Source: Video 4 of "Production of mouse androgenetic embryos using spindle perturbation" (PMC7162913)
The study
The authors take mouse oocytes arrested at metaphase of the second meiosis, activate them with strontium or fertilise them in vitro, and test how low doses of nocodazole, a drug that destabilises microtubules, affect the spindle, the chromosomes and the division that follows.

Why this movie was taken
It is the untreated control for one of the marker proteins, in activation medium (M16 with strontium chloride and EGTA) without nocodazole. The oocyte was injected with mRNAs. Magenta is Histone H2B-mRFP1, marking chromosomes; green is EGFP-Anillin (a C-terminal Anillin construct). Anillin is a conserved component of the contractile ring. Single panel, live spinning-disk confocal imaging at 37 °C; z-stacks of 16 planes, 1 µm apart, were collected to cover the spindle. The printed clock (hr : min) runs from 00:00 to 02:00 over 25 frames, so about 5 min per frame if evenly spaced; what time zero marks is not stated for the movie. No scale bar is visible in the first and last frames.

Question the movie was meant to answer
Where is EGFP-Anillin in an activated oocyte without the drug, and how does its distribution change over time relative to the chromosomes?

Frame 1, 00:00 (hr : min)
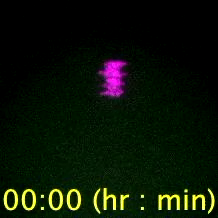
The mouse egg is still holding its chromosomes at metaphase of meiosis II: H2B-mRFP1 marks one compact plate seen edge-on, with arms jutting from both faces and no gap between sister chromatids. Cytostatic factor normally maintains this arrest by restraining the APC/C, which keeps cyclin B-Cdk1 high and cohesin intact. Strontium evokes calcium rises that, in other work, relieve the block, so separase can free the sisters and falling Cdk1 activity permits cytokinesis. Half the chromatids then leave in a small second polar body.

The spindle is unlabelled, but its axis should run perpendicular to the plate. The faint cytoplasmic signal fades just beyond one end of the plate, so the cortex is probably there and the spindle probably lies parallel to it, the usual arrangement before activation-induced rotation.

EGFP-Anillin reports on the division machinery. Full-length Anillin links actin, myosin II, septins and RhoA at the furrow; which of these contacts this C-terminal construct keeps is not stated. Here it is only weak and diffuse in the cytoplasm, with no enrichment at the cortex or around the chromosomes, as expected before anaphase signals activate RhoA. The drug-free control asks when and where Anillin gathers as the chromatids separate.

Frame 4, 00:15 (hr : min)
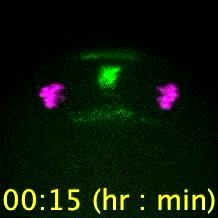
The egg has left metaphase II arrest, and Anillin is gathering between the separating chromatids. Separase has presumably cut the remaining cohesin: sister sets part by 00:05, with thin H2B strands briefly trailing between them, and no bridge is visible from 00:10. Separation then slows and each set compacts. The wide final gap suggests spindle elongation as well as poleward pulling.

EGFP-Anillin is only a faint haze between the sets at 00:10, then forms a bright equatorial patch and a thin arc at the nearby cortex by 00:15. This late, abrupt gathering fits falling Cdk1 activity letting central-spindle Ect2 activate RhoA, though neither is labelled. The patch lies cortex-ward of the line joining the chromatids, so it could be midzone-associated or cortex seen face-on. A weaker, speckled band on the inner side may be another part of the cortical zone in projection.

The sets still lie side by side beneath the arc, supporting a spindle parallel to the cortex. No rotation or clear furrow ingression is visible yet.

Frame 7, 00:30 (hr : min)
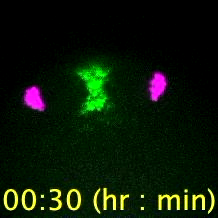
The egg is concentrating its division machinery into a tight zone across the spindle midzone, probably as the cortex begins to furrow. At 00:20 the cortical EGFP-Anillin arc has shortened and thickened while the inner band brightens. The central patch then tapers inward, and by 00:30 all three have merged into an hourglass between the chromatid sets. Gathering is uneven: total Anillin signal drops by about 40% at 00:25 and recovers by 00:30 while H2B-mRFP1 hardly changes, so recruitment may pulse, or part of the zone may briefly leave the imaged planes.

The hourglass's outer end lies deeper than the original arc, so the cortex has probably been drawn in, although no membrane marker or clear notch confirms this. This narrowing fits RhoA-driven actomyosin contraction gathering Anillin into a ring, with midzone microtubules keeping it centred. Projection cannot separate midzone from cortical Anillin.

The chromatid sets become smooth and compact, and their separation levels off after 00:20, so spindle elongation is nearly finished. The line joining them tilts by about 6 degrees, but both sets still lie against the cortex, so this may be a slight turn of the egg rather than spindle rotation. No polar body has formed.

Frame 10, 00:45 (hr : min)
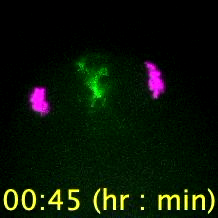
The egg's Anillin assembly is remodelled or briefly lost from view, while the spindle has only just begun, if at all, to turn relative to the cortex. EGFP-Anillin is packed into a dense block across the midzone at 00:35; the inner end breaks into speckles, yet the total falls only slightly by 00:40. At 00:45 less than half of that remains, as a thinner, dimmer, branched strand. Uniform bleaching would not explain this sudden, inside-first loss. Pulsed RhoA signalling or ring remodelling could. So could signal leaving the imaged planes, although H2B-mRFP1 in both sets stays constant.

Two arms now splay toward the cortex, with faint signal beyond the earlier outer end. They could line the walls of a fold or mark a furrow partly relaxing, so the hourglass was not necessarily a stable, closing ring.

The line joining the chromatid sets tilts from about 7 to 10 degrees, but both sets still lie close to the edge of the cytoplasm, the inner one marginally farther from it. Tilting of the whole egg could account for most of this change. In other mouse eggs, true rotation carries one set under the emerging polar body and leaves the other deeper. Both sets remain compact, with no evident polar body.

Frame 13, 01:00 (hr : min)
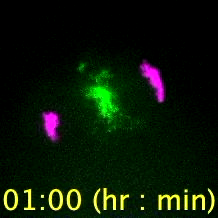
The egg is rotating its anaphase spindle and rebuilding the Anillin assembly across it. The line joining the chromatid sets turns from about 10 to 23 degrees, roughly one degree per minute. The inner set sinks away from the cortex until its depth is nearly a third of the distance between the sets, while the outer set stays against the cortex. This loss of symmetry shows rotation relative to the egg, not just a tilting egg. In other mouse eggs, RhoA-driven furrow ingression pushes the midzone inward while Ran/Cdc42-polarised cortex attracts both sets, an unstable balance that ends when one set loses its hold [PMC8448345]; opposing cytoplasmic flows have also been proposed.

EGFP-Anillin first re-brightens at the core as a faint speckled fan spreads deeper at 00:50. The fan fills in, then largely condenses into a dense band by 01:00. The loss at 00:45 was therefore transient, although return from unimaged planes could explain it as well as reassembly. The new band lies deeper and roughly perpendicular to the tilted axis, suggesting that midzone microtubules still position it. A speck near the cortex separates, probably a remnant of the earlier furrow.

The outer chromatids now form a thin crescent, perhaps fitting the curved cortex. No separate polar body is evident.

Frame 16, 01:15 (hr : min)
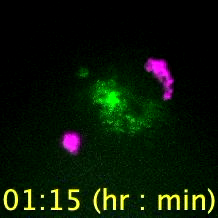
The egg is turning its anaphase spindle further while reshaping Anillin from a broad band into a compact core with a wider collar. The line joining the chromatid sets hardly turns between 01:05 and 01:10 (about 26 degrees), then reaches about 37 degrees by 01:15. The inner set nevertheless moves farther from the cortex in both steps, so the jerky angle may come partly from movement of the egg: the cortex on the inner set's side also drops inward at 01:15. Collapse of the cortical bulge over the internalised set could contribute, as happens in other mouse eggs [PMC8448345], but the membrane is unlabelled.

The EGFP-Anillin band dims by about a third at 01:05–01:10 and shrinks to a bright core, which stays between the sets, probably at the midzone. Signal recovers by 01:15 as speckles spread around the core and an arc sweeps from below it toward the deeper end of the outer chromatids. This could be a contractile collar viewed obliquely, marking the base of an emerging polar body around the outer set, but without a membrane marker that remains a guess.

The inner chromatids round up, through compaction or a changed viewing angle; the outer set remains a curved, uneven crescent.

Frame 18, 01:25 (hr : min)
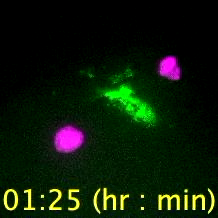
The egg is drawing its loose Anillin collar into a tight contractile band, probably the ring that will cut off the second polar body. At 01:20 the speckled EGFP-Anillin arc has pulled in to an oblong zone joined to the bright core, and by 01:25 it is narrower, denser and much brighter. The speckled, slightly hollow stretch fits a ring seen obliquely and strengthens the collar idea. The former core now caps the cortex-ward end, so it may be part of the ring rather than purely midzone. The band crosses the spindle axis closer to the outer set, as expected for an unequal division, though no membrane marker shows a polar body.

The angle of the chromatid line stalls between 35 and 40 degrees, while the sets move about 10% farther apart. The added distance lies between the inner set and Anillin; the gap from Anillin to the outer set does not grow. Along with the inner set's increasing depth, this suggests that the inner set is moving deeper rather than the outer one being pushed away from the ring.

The outer crescent becomes a compact wedge, and the inner set roughly doubles in projected area and rounds up. Early decondensation could explain the latter, but reorientation could alter both outlines.

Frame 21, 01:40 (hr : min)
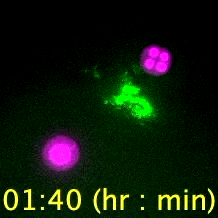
The egg is leaving meiosis and rebuilding nuclei around both chromatid sets while Anillin remains concentrated at the division site. The inner set continues the enlargement begun earlier and the outer set starts to swell by 01:30; both widen by more than a quarter from 01:25 to 01:40. Their total H2B-mRFP1 signal rises by about half or more, which suggests histone import as well as decondensation. By 01:40 the inner one has a dense core within a dimmer shell, and the outer one shows four dense, rounded bodies in a fainter round background. Falling Cdk1 activity would allow envelope assembly and import, so these are probably a forming pronucleus and a polar-body nucleus, although no envelope is labelled. The dense bodies could be compact chromatin or nucleolus precursor bodies; why the two sets are organised differently is unclear.

The EGFP-Anillin band shortens by about a fifth and its deeper end curls into a small hollow loop, with a block on the outer set's side. This fits a constricting ring seen obliquely, with the block perhaps at the midzone remnant, but closure is not shown.

The sets spread until about 01:30, then hold their distance. Their joining line turns from about 38 to 44 degrees after 01:35 as the outer set shifts sideways, but the Anillin band keeps its orientation, so the outer nucleus is moving relative to the division site rather than the whole apparatus turning.

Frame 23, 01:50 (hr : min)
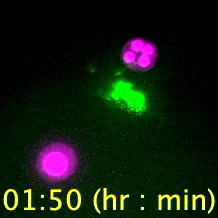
The egg is tightening its Anillin assembly while both sets of chromatin keep expanding into nuclei. The hollow loop seen at 01:40 becomes a notch and is almost filled by 01:50. The block beside the outer nucleus fuses with the band, and the side arm fades, while total EGFP-Anillin hardly changes. The remaining signal forms a shorter, thick, two-lobed mass, as expected if an obliquely viewed ring is closing around the midzone. Reorientation could also hide an opening, so neither abscission nor a midbody is shown.

The nuclei each widen by about 10%. The outer one keeps four dense H2B-mRFP1 bodies, which spread to leave a dimmer centre; the inner one keeps a single, now off-centre core. Continued nuclear import and envelope growth probably drive this swelling.

The line joining the nuclei turns from about 44 to 52 degrees with little change in separation, as the outer nucleus shifts sideways and the inner moves deeper. The Anillin band turns by only a few degrees, so the nuclei are mainly repositioning across a nearly fixed division plane. Their line ends close to perpendicular to that plane, which fits one nucleus settling on each side of the ring; turning of the whole egg should have carried the band by the same angle.

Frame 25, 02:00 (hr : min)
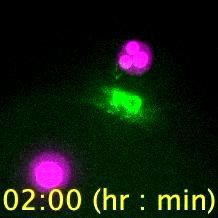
The egg ends the movie with its Anillin assembly still in place beneath what is probably the second polar body. The brightest EGFP-Anillin becomes more compact while weak speckles spread along the egg-facing side and flanks, perhaps over cortex at the polar body's base. Total signal stays nearly constant, so Anillin seems redistributed rather than lost. A small dim hole is visible in the deeper lobe at 01:55 and 02:00, so closure is not established; it could be a residual ring lumen or a gap around compacted midzone material. The outer nucleus lies beyond the faint edge of the egg cytoplasm, supporting extrusion, but abscission is not shown.

The line joining the nuclei pauses near 54 degrees. They separate about 5% further as the inner one moves deeper, while Anillin keeps its distance from the outer one. The band itself turns by nearly 10 degrees, perhaps as the polar-body base reshapes. Early pronuclear migration is possible.

Nuclear swelling has slowed. The outer nucleus goes from four dense H2B-mRFP1 bodies to three, one larger, through fusion or overlap, while the inner core widens within its shell. Chromatin reorganisation or coalescing nucleolus precursor bodies could produce this; in other mouse embryos several small precursor bodies fuse into one [PMC6101414].

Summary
The mouse egg leaves metaphase II arrest, divides its sister chromatids and probably discards one set in a second polar body. At 00:00 H2B-mRFP1 marks a metaphase plate and EGFP-Anillin is weak and diffuse. The sisters part by 00:05, presumably after APC/C activation frees separase. Falling Cdk1 activity would then allow RhoA signalling, and Anillin gathers between the sets at 00:10–00:15, condensing into an hourglass by 00:30. Its signal dips briefly at 00:25 and 00:45, regathers by 01:00, dims again at 01:05–01:10 and spreads as a speckled collar by 01:15. Both sets lie against the cortex until about 00:45; then the inner one sinks steadily while the outer stays near the surface, so spindle rotation begins at 00:45–00:50. Anillin compacts by 01:25, nearer the outer set, probably as the ring at the polar-body base. The inner set enlarges from about 01:20 and the outer from 01:30, with rising H2B signal, probably as nuclei reform. The line between them reaches about 52 degrees by 01:50, its last part from nuclei shifting across a nearly fixed Anillin band. At 02:00 the bright Anillin mass is compact, but neither ring closure nor abscission is shown.

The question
The movie answers this partly. EGFP-Anillin is diffuse at metaphase (00:00), then concentrates between the separated chromatids rather than on them (00:15–00:30). It stays in that gap while dipping (00:25, 00:45, 01:05–01:10), spreading (01:15) and compacting (01:25–02:00), ending closer to the outer, probable polar-body nucleus. No obvious signal builds up on chromosomes or in the reforming nuclei. The authors' caption calls this a contractile ring around the midzone. In their control PRC1 movie the midzone begins as a narrow plate on the line between the sets; the first bright Anillin patch lies cortex-ward of that line, with further bands outside it, so much of it is probably ring rather than midzone. The split between these pools is still unresolved, because membrane and microtubules are unlabelled and the view is projected. This is one oocyte with a C-terminal construct, and drug effects cannot be judged here.

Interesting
First, Anillin falls by about 35–55% at 00:25, 00:45 and 01:05–01:10, each time recovering within 5–10 minutes, then stays high once the off-centre band forms. PRC1 shows no such dips in the sibling control, and H2B totals stay roughly steady here. The egg may recruit Anillin in pulses before the ring stabilises. I am unsure, since a wide ring could leave the 16 imaged planes when chromosomes and midzone do not; deeper stacks with membrane and active-RhoA reporters would test this.

Second, the dense H2B-mRFP1 bodies are smooth and round, and the outer nucleus goes from four at 01:40 to three, one larger, by 02:00. Besides compact chromatin, they could be nucleolus precursor bodies holding excess H2B; in other mouse embryos several small ones fuse into one [PMC6101414]. I am moderately unsure; DNA dye, an NPM2 reporter and lower H2B expression would distinguish these.

Third, the inner set sinks while the outer stays at the cortex, and the division plane then seems set before the nuclei line up: the Anillin band takes its final tilt by about 01:20, while the nuclear line becomes perpendicular to it only by 01:45–01:50. In other mouse eggs furrow ingression and cortical attraction of chromatin drive rotation [PMC8448345], and either set can win. I am fairly confident of the motion but not the mechanism; cortical landmarks, a spindle marker and local actomyosin inhibition would help.

